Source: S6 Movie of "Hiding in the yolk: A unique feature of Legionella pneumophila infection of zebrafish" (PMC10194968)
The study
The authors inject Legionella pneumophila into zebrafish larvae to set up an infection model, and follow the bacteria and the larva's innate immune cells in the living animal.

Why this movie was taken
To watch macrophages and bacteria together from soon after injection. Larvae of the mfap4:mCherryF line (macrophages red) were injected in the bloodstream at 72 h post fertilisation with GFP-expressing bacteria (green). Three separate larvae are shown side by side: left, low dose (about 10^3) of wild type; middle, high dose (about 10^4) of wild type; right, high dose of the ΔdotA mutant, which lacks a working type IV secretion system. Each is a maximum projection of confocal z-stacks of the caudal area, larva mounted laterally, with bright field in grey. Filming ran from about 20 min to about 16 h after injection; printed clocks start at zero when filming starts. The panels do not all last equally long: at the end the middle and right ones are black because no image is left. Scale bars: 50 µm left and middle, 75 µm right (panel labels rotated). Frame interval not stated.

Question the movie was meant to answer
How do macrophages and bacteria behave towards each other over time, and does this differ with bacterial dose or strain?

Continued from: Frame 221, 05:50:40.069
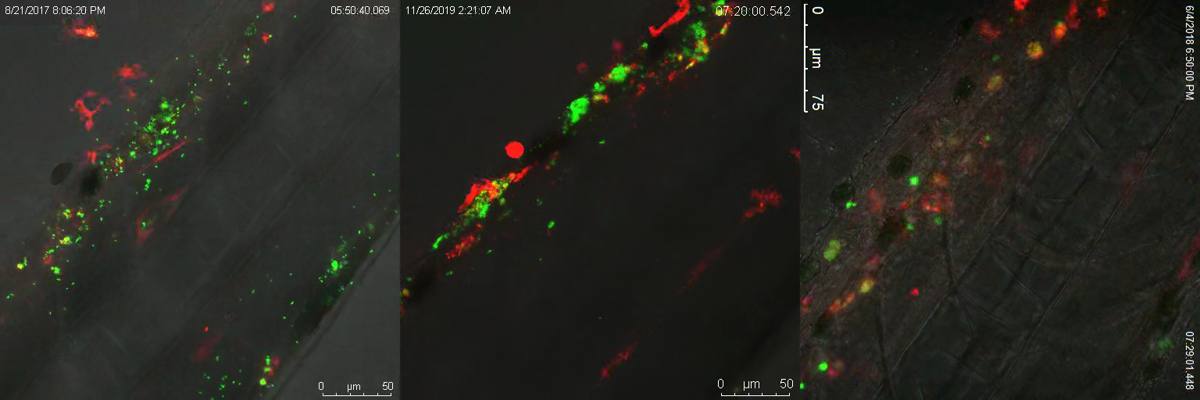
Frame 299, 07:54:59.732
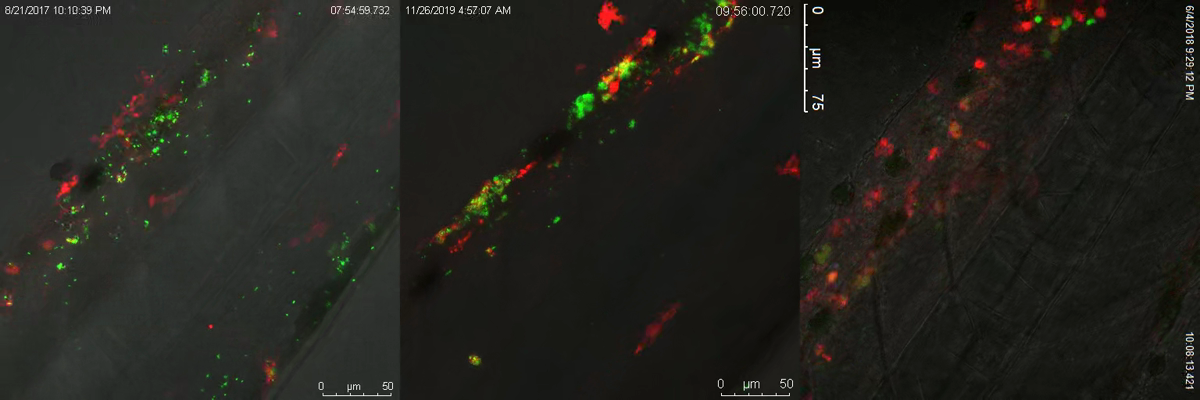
Low-dose wild type is losing bacteria before many macrophages arrive. GFP in the haematopoietic tissue falls from about half to under a third of its starting area over these two hours. It falls just as much in the second cluster, where macrophages are few, so unlabelled phagocytes, bacterial death without macrophages, dispersal or bleaching must contribute. The macrophages gathered outside the vascular tissue only now move in, lying along the main cluster and beside the pigment cells by nearly 8 h.

At high wild-type dose, the large macrophage over the lower mass is gone by 7 h 44, leaving fine-grained mixed signal: perhaps ingested material, or fragments of dying cells. The round cell very probably divides. It elongates at 7 h 36, is bilobed at 7 h 40 and is two similar cells at 7 h 44, which then crawl apart, so macrophages can still multiply here. One daughter reaches the compact clump by 8 h. The part of the upper mass beside the clump carries both signals repeatedly from about 8 h 30 to 9 h 56, longer than earlier brief contacts, so uptake is more plausible there; the clump itself stays mostly GFP-only.

ΔdotA tissue is now dominated by discrete macrophages with little GFP, supporting digestion. One large GFP body rimmed with mCherry crawls about 40 µm between 9 h 06 and 9 h 31, probably a heavily loaded macrophage. A few bright, mCherry-negative bodies remain.

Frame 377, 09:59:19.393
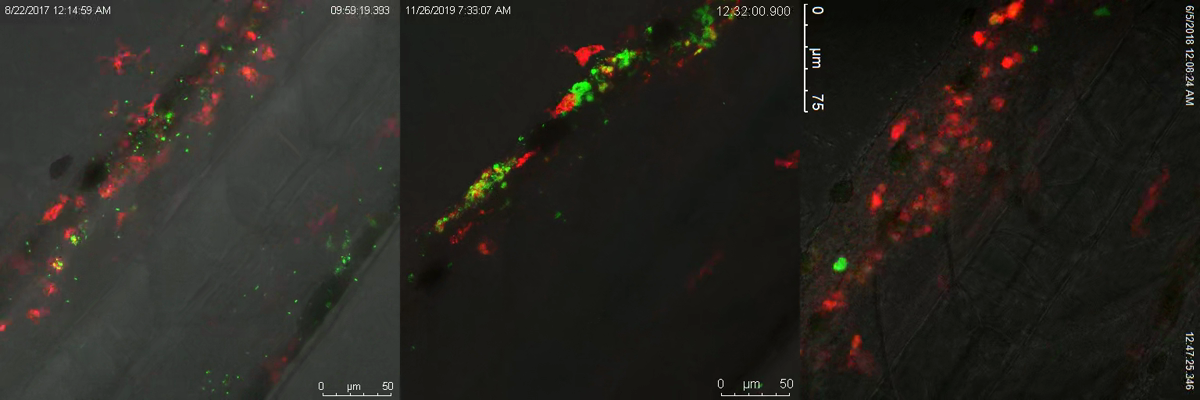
Low-dose wild type now meets a real macrophage influx, and its bacterial load keeps falling. Branched macrophages first crawl in from outside the vascular tissue. From about 9 h others line the vessel, and by 10 h macrophage signal is about 1.5 times its starting area and cells lie through and around the main cluster, where GFP is reduced to fewer, smaller dots. Most of the GFP had gone before the influx, so these cells are finishing clearance rather than starting it. Next to the pigment cell, a macrophage meets the speckled infected cell by 8 h 36. Bright GFP remains there at 8 h 55, but by 9 h 40 mostly mCherry is left, suggesting digestion or departure. The lower infected cell keeps its GFP.

At high wild-type dose macrophages become scarcer, their signal now about half the starting area, while GFP area barely falls. The part of the upper mass beside the compact clump carries mCherry past 11 h but is mostly GFP-only by 12 h 32, with small double-labelled patches, so any uptake was partial. Macrophage loss is likely, but no death is seen.

ΔdotA tissue refills with bright, largely GFP-free macrophages as its mixed bodies fade. Their signal had sunk to roughly a fifth of its starting area by about 9 h and now climbs past half, so clearance is followed by recovery, through immigration or new production. A lone mCherry-negative GFP body appears by 12 h 47.

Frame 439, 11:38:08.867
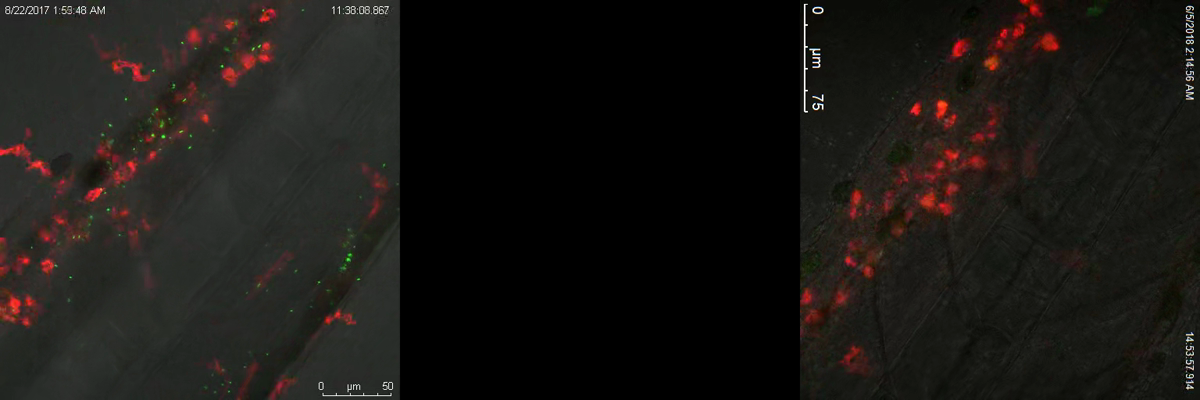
Clearance now separates the larvae. At high wild-type dose, the few macrophages still patrol actively but do not reduce the load. Two work around the compact clump; at 12 h 52 and 13 h 12 mCherry overlaps the bacteria just above it, and by 13 h 36 both lie rounded nearby, largely GFP-free. By 14 h 16 one macrophage trails a long process past the pigment cell and another lies on the lower mass. The clump and both masses remain bright in the last image at 14 h 32, with macrophage signal down to about a third, so the remaining macrophages can move and make contact, but probably cannot ingest such large loads.

At low dose, macrophages keep gathering along the vessel, especially at its lower end, until their signal is about twice its starting area. The lower infected group stays bright until about 11 h. Within three minutes its brightest part then shifts nearly 20 µm, overlapping mCherry, and moves on for another quarter of an hour: a macrophage has probably picked it up and is carrying it off, leaving small dots behind. Macrophages also reach the second cluster's vessel, but scattered bacteria persist in both places.

The lone GFP body in the ΔdotA larva shifts roughly 20 µm in four minutes and is then lost, and another passes at about 14 h 13, so a few laden cells or clumps still travel through. Numerous macrophages remain, with little GFP, supporting near-complete local clearance.

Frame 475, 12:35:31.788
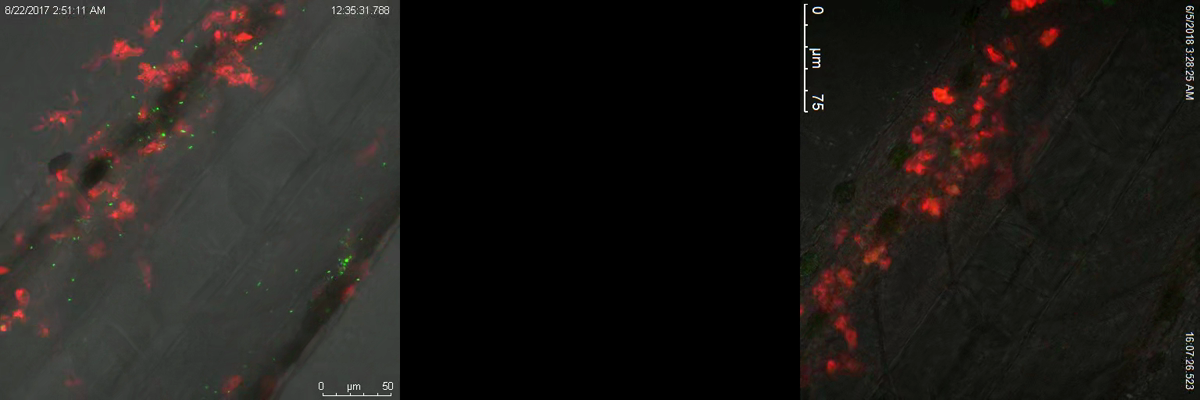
Macrophages keep patrolling the low-dose larva, and the bacterial remnant keeps dwindling. Branched cells crawl in the tissue beside the vessel and past the pigment cells, changing shape and place every 10 minutes. Over this hour GFP area in the haematopoietic tissue falls by about half and the number of dots by about a quarter, with no sign of growth. A few macrophages in the tissue margin carry a GFP dot, so some bacteria are inside moving cells. Other dots around the main cluster hold their positions, including one bright dot that macrophages repeatedly approach; these probably lie outside cells or in stationary unlabelled cells such as endothelium. Clearance is therefore continuing but uneven. Macrophages also thin out at the vessel's lower end, and one crawls along the second cluster's vessel while its bacteria persist.

The ΔdotA macrophages stay numerous, shuffling within the tissue. One stretches and crosses the muscle by tens of micrometres between about 15 h 30 and 15 h 55. A bright GFP body appears at the tissue's far end at 15 h 30 and is gone by 15 h 43, so clearance here is local: some laden cells or clumps probably still circulate or migrate.

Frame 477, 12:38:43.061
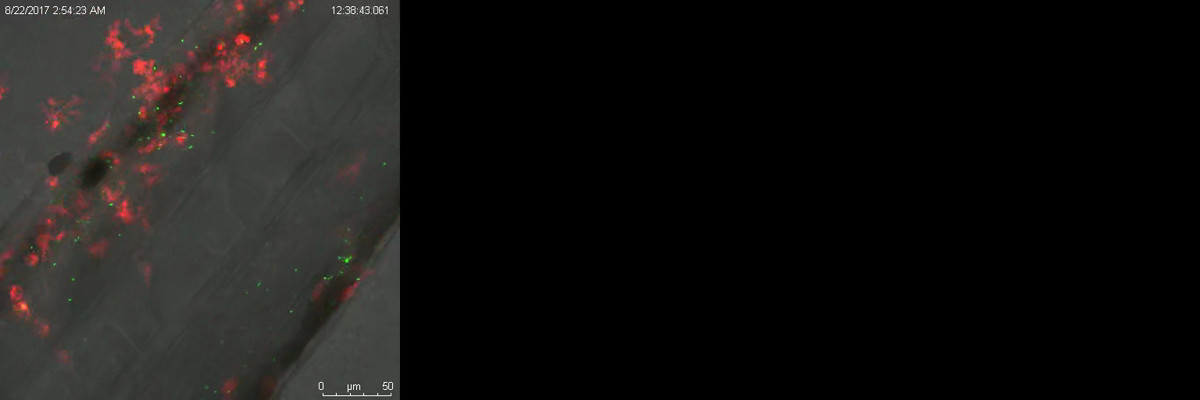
In the low-dose larva, macrophages continue to patrol without visibly removing the remaining bacteria. Over about three minutes, those outside the vascular tissue spread and branch, one appears between the pigment cells and the main cluster, and mCherry extends along the second cluster's vessel. Meanwhile, the GFP dots in the main cluster and the bright clump in the second largely hold their places. These bacteria are probably out of reach or held in stationary unlabelled cells; three minutes is too short to judge killing or growth.

The ΔdotA recording has simply ended, so its last state stands: many macrophages and little GFP. The three larvae thus stand far apart: at low dose only a few per cent of the starting GFP area remains, at high wild-type dose bright masses persisted to the last image, and without Dot/Icm secretion local clearance is nearly complete. With one larva each, that suggests, but cannot prove, that both dose and secretion matter.

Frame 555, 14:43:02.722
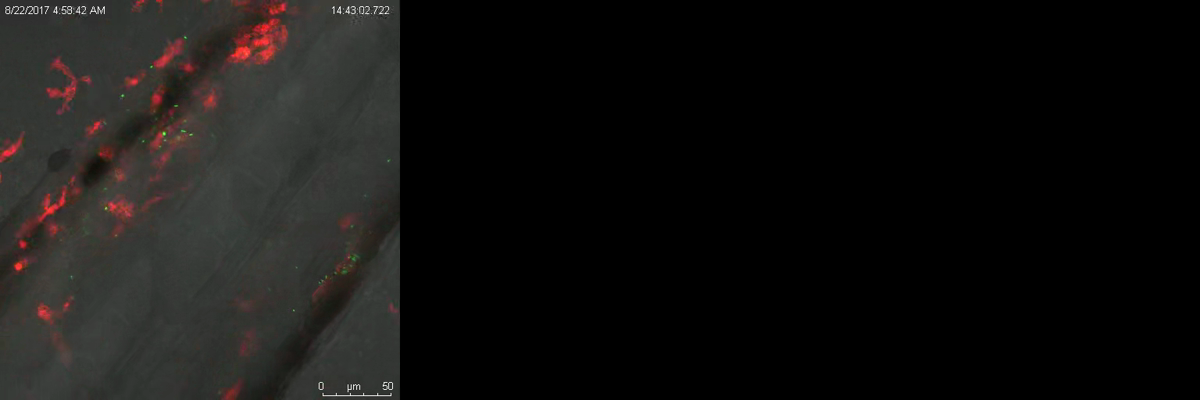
In the low-dose larva, the bacterial remnant goes on shrinking, and this time a macrophage can be seen reaching bacteria that then diminish. Around 14 h one stretches a thin process across the muscle toward the second cluster. By 14 h 08 a bright macrophage body lies against its bright clump, and it stays there until about 14 h 20, then moves along the vessel. By 14 h 43 the clump's GFP is dimmer and split into small dots among mCherry, as if it had been pulled apart and partly ingested, though a focus shift could contribute. Below the pigment cells, several GFP dots persist until about 14 h, then most are lost by 14 h 43 as macrophages pass through.

Contact still does not guarantee removal. Macrophages mesh over the main cluster at 13 h 42 and thin out again, while its brightest dot and several neighbours keep their places, probably sheltered or held in unlabelled cells.

The macrophages themselves redistribute. They pack into a dense group at the vessel's upper end from about 14 h, while numbers fall along the middle and lower vessel. Their total signal drops only slightly, so cells are mainly moving, and no macrophage death is seen.

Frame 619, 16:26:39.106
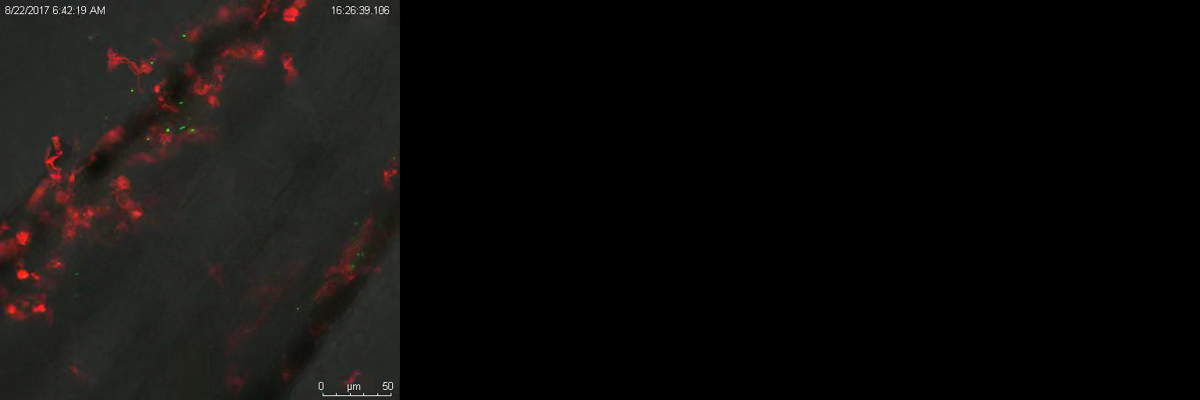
In the low-dose larva, macrophages are redistributing rather than withdrawing. The dense group at the vessel's upper end breaks into separate cells by about 15 h 18, while macrophages collect around and below the pigment cells, and many, often compact, line the lower vessel by 16 h 27. Branched cells outside the vascular tissue keep crawling and changing shape, as in active surveillance.

The main cluster's brightest bacterial dot shows overlapping mCherry at 15 h 18 and 15 h 50, but is GFP-only by 15 h 34 and again after 16 h. Macrophages therefore probably pass over it without keeping it, and it and its neighbours hold their places, favouring a sheltered site or a stationary unlabelled cell.

In the haematopoietic tissue as a whole the GFP load has levelled off at a few per cent of its start. Few dots remain below the pigment cells, and the second cluster's GFP fades to a few specks among spreading mCherry. Digestion is likely there, though dispersal, focus or bleaching may contribute. The larva ends with nearly cleared tissue, a small persistent remnant and no visible bacterial growth.

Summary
The caudal haematopoietic tissue traps blood-borne bacteria, and motile macrophages then find, sample and sometimes engulf them. By the start of filming, about 20 min after injection, all three larvae held trapped bacteria, some overlapping macrophages. For hours macrophages touched bacteria and left, often without visible uptake.

In the low-dose larva, GFP area fell by about a third in 1.5 h, held to about 4 h, then dropped below a third by 8 h, before the strong macrophage influx at about 9 h. By 16 h 27 only small remnants stayed, among about twice the initial macrophage signal.

In the high-dose wild-type larva, GFP area fell to about 60% by 5 h and then changed little until 12.5 h; bright masses remained in the last image at 14 h 32. Several macrophages on the bacteria stopped moving and became beaded fragments, one nearby very probably divided, and macrophage signal fell to about a third.

The ΔdotA masses separated into rounded bodies within about an hour. GFP area halved by about 3.3 h and was near an eighth by 7.5 h. Macrophage signal dipped to about a fifth by 9 h, then recovered, leaving many largely GFP-free macrophages. Digestion probably explains much of the fading, but dispersal, focus and bleaching also contribute. Clear bacterial growth was not seen.

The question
The movie answers partly. Macrophages approach bacteria at both doses and with both strains, so early contact needs neither a high load nor Dot/Icm secretion (first frames). Outcomes then diverge: near 10 h at low dose and 12.5 h in the high-dose larvae, macrophages surround a reduced low-dose load, few distinct macrophages accompany persistent wild-type masses, and many macrophages remain where ΔdotA has nearly gone. The high-dose pair points to secretion and the wild-type pair to dose. However, low-dose GFP also fell where macrophages were few, so they are not the only cause of its loss. Each condition has one larva, starting loads differ locally, and projections cannot prove uptake, replication or macrophage death.

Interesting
1. ΔdotA masses become rounded, mCherry-negative GFP bodies roughly 10 µm across (1–2.5 h), some changing place. Neutrophils are the likely carriers. In the study's neutrophil-reporter movie, ΔdotA GFP overlapping neutrophils rises from about 20% to 75% within some 4 h, while in high-dose wild type the overlap falls below 10% and neutrophils dwindle. Fairly sure, though those are different larvae. Test: image both reporters in one larva, and deplete neutrophils.

2. Some low-dose bacteria hold their positions for hours while macrophages pass, and a few remain at 16 h 27. They may sit in scavenger endothelium or a sheltered extracellular niche. The persistence is clear; the site is a guess. Test: endothelial reporter, electron microscopy and a bacterial viability reporter.

3. Macrophage signal recovers late in the low-dose and ΔdotA larvae but keeps falling at high wild-type dose. Macrophage death is a good candidate, given the immobile fragments. Loss of mfap4 expression seems less likely, as the promoter stays active in mycobacterium-infected macrophages [PMC4596833]. Recovery may be immigration or new production, since intravenous E. coli expands macrophages in this tissue, although over longer times [PMC5105072]. The contrast is visible but its cause is uncertain. Test: count macrophages in many larvae, with photoconversion and a death reporter.

